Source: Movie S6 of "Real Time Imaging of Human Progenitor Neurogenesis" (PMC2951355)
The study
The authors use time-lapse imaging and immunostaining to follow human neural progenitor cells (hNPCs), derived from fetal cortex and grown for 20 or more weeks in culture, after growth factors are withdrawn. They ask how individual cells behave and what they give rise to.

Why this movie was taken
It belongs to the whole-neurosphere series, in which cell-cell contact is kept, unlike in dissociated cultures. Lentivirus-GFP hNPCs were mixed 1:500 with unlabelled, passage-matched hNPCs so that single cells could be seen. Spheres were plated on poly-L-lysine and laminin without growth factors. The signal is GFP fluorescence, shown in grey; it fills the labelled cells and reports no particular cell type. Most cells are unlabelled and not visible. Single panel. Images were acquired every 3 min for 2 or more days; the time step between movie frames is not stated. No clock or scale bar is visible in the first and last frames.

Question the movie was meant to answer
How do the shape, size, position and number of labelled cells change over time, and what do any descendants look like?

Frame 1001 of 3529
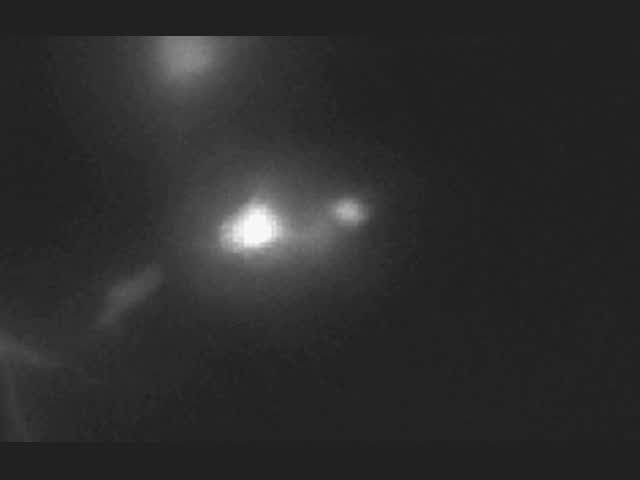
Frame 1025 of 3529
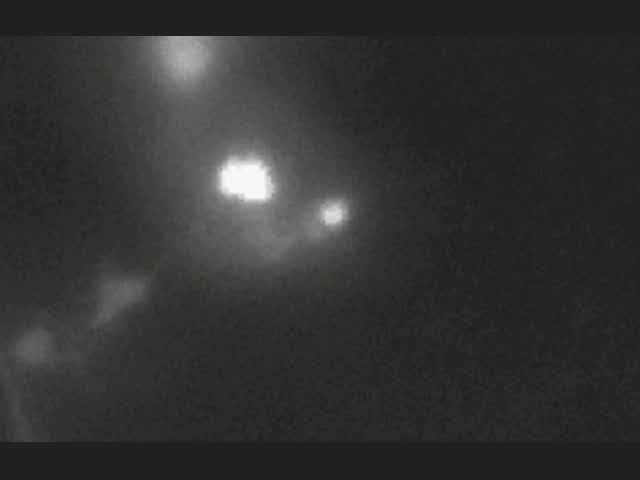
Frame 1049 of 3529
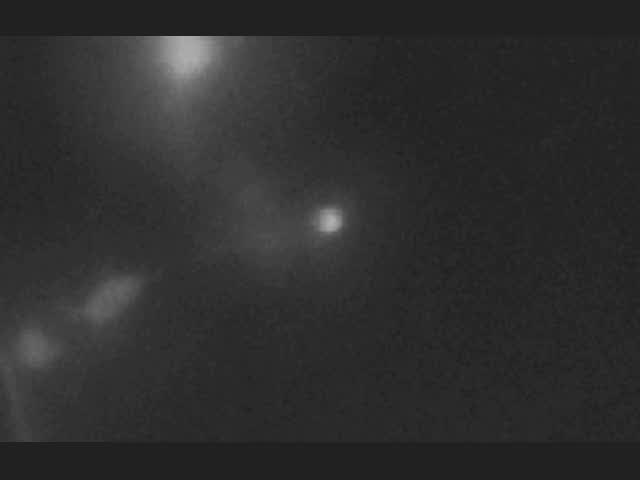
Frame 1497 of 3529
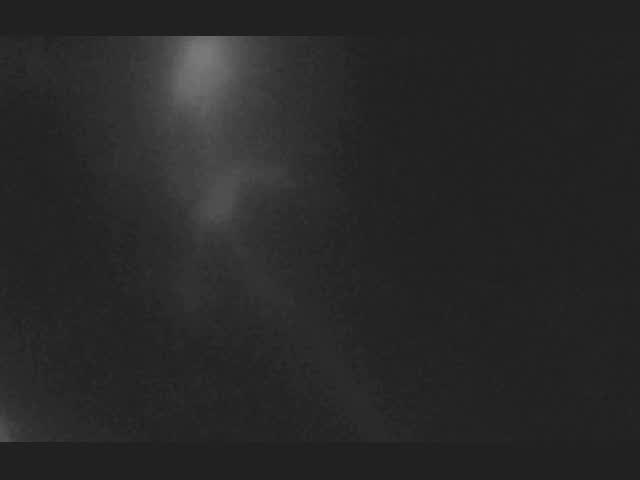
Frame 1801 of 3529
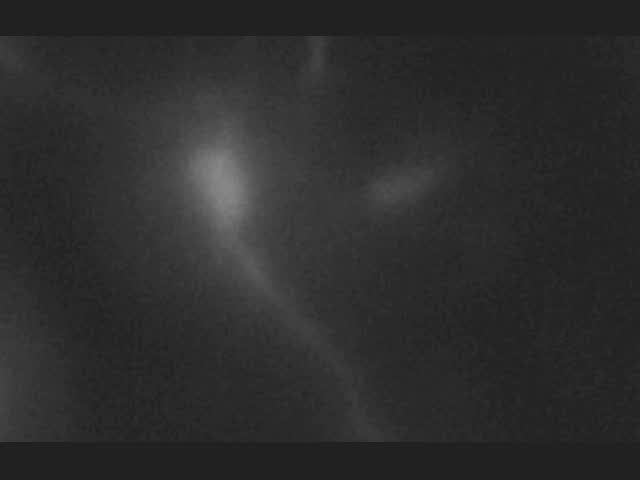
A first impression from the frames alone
Two neighbours moving away from the brightest cell both turn back after it vanishes. Seen: between about 605 and 1001 the upper cell moves outward, then stalls at the field edge. The multipolar daughter shifts away from the bright cell between 908 and 1049. After the bright cell vanishes (by 1049), the daughter turns inward (1109-1412) and crosses near the vacated region by 1613. The upper cell moves back into the field from about 1497. Inference: the death may have removed repulsion or crowding, opened space, or released an attractant such as ATP. The two reversals differ in delay and this is one event, so coincidence or sphere flattening is quite possible.

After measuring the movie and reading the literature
Neighbours wander past a dead cell's site
After the brightest labelled cell broke up and vanished, 2 of 3 labelled neighbours later moved into its area, but one had already been going back and forth, both went on past the spot and the third left, so this single event does not show that the death drew them in.

What cannot be tested comes first: Movie S6 holds one disappearance, no comparable one was found in S3, S4 or S5 (0 of 3), and unlabelled cells are invisible. No cause can be shown here.

The bright cell does break up. It becomes lobed at frames 973-997, splits into two round bodies, and the large one is gone between 1045 and 1051. That looks like cell death, though detachment or lysis is possible. Fig. 6 time stamps place it near 22.7 h (inferred).

Of three labelled neighbours, two later entered the area, neither stayed, and one left.

The multipolar daughter's path was not 'away, then back'. It came toward the bright cell from 811, pressed against its edge at 955, retreated quickly while that cell was breaking up, turned inward at about 1063, passed within about 48 px of the site at 1477, and reached 152 px on the far side by 1915. The first three turns hold for four choices of site. I followed it closely through the stretch where it merges with the upper cell's glow.

The upper cell climbed past the bright cell at a near-constant distance, then lay against the crop edge, where its stall and turn cannot be measured. It grew a long process downward at 1243-1435, and its soma followed 9-11 h after the death, passed near the site and left at the bottom. This looks like translocation along a leading process, judged by shape.

Stage drift is not the cause: debris moved left while the daughter moved right.

Reversals also occur without an evident neighbouring death: one multipolar cell in S5 turned 7 times in x and 6 in y. Several measurements go against my reading. That cell's six separate 9-h net moves were 34-76 px, against 132 px for the daughter's inward run, and runs of 100 px toward a point made up only 0.45% of its windows. The daughter also moved little before break-up (41 px net over 709-955) and more afterwards. S5 therefore supports frequent turning, not the size of this run, and a local effect of lost contact on this one cell keeps about 25%.

The paper says only that this daughter grows and migrates; Figs 4-6 do not plot the event. Frequent direction changes are described for multipolar cells (PMC4231986). A joint response of both neighbours to the death is not supported.

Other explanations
1. Opened space or lost contact, for the daughter only (1 cell): about 25%. For: it touched the bright cell until about 967, then became more mobile and crossed where the last large body had been (34 px from it at 1501). Against: it kept going to 185 px from that body on the far side; unlabelled cells (about 499 of 500) are unseen, so the space may not be empty.
2. Diffusible attractant (ATP or other find-me signal) acting on both: about 4%. Against: the daughter first retreated during break-up, delays differ about tenfold, the upper cell moved after visible debris had faded, 1 of 3 neighbours left, 0 of 2 stopped.
3. Repulsion by the bright cell, relieved by death: about 3%. Against: the daughter approached it at 811-955, and the upper cell slid past at 105-128 px.
4. Drift, focus or tissue flow: about 3%. Against: debris, daughter and upper cell moved differently at the same time; flow of unlabelled cells is not excluded.
All percentages are judgement.

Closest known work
Nearest: PMC4231986 (opened in passages), a review: multipolar cells migrate with frequent changes of direction at 2-4 um/h; a random walk turning every hour is discussed, as is guidance by Eph/ephrin. Same: erratic reversals of a multipolar cell. Differs: neocortical intermediate zone, no nearby death. Left as new: only one daughter's retreat and return around one disappearance, untested.
PMC12528690 (opened in passages): adherent apoptotic cells leave a 'footprint of death' that flags the site to phagocytes. Same: a death site can act on neighbours. Differs: fibroblasts and macrophages, not progenitors; no engulfment is seen in S6.
PMC8213124 and PMC9456247 (not opened; abstracts): find-me signals attract phagocytes. Differ: phagocytes.
PMC2951355 (opened): source, does not mention it where read.
Searches for progenitors moving to dying neighbours gave no match by title or opening; a limited search.

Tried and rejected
Trackers seeded wrongly lost the daughter and were discarded after overlay checks; one script failed. The first zigzag counter failed and was replaced by one that passed a synthetic test. Smoothing across the 1531-1627 gap gave a false minimum, corrected in a check. Upper-cell reversal time: rejected, clipped by the crop. Shared drift: rejected as cause. The early upper-cell track at about 301-460 lags the soma and serves only for the general path. S5 as proof that the size of the run is ordinary: rejected, its excursions are too small.

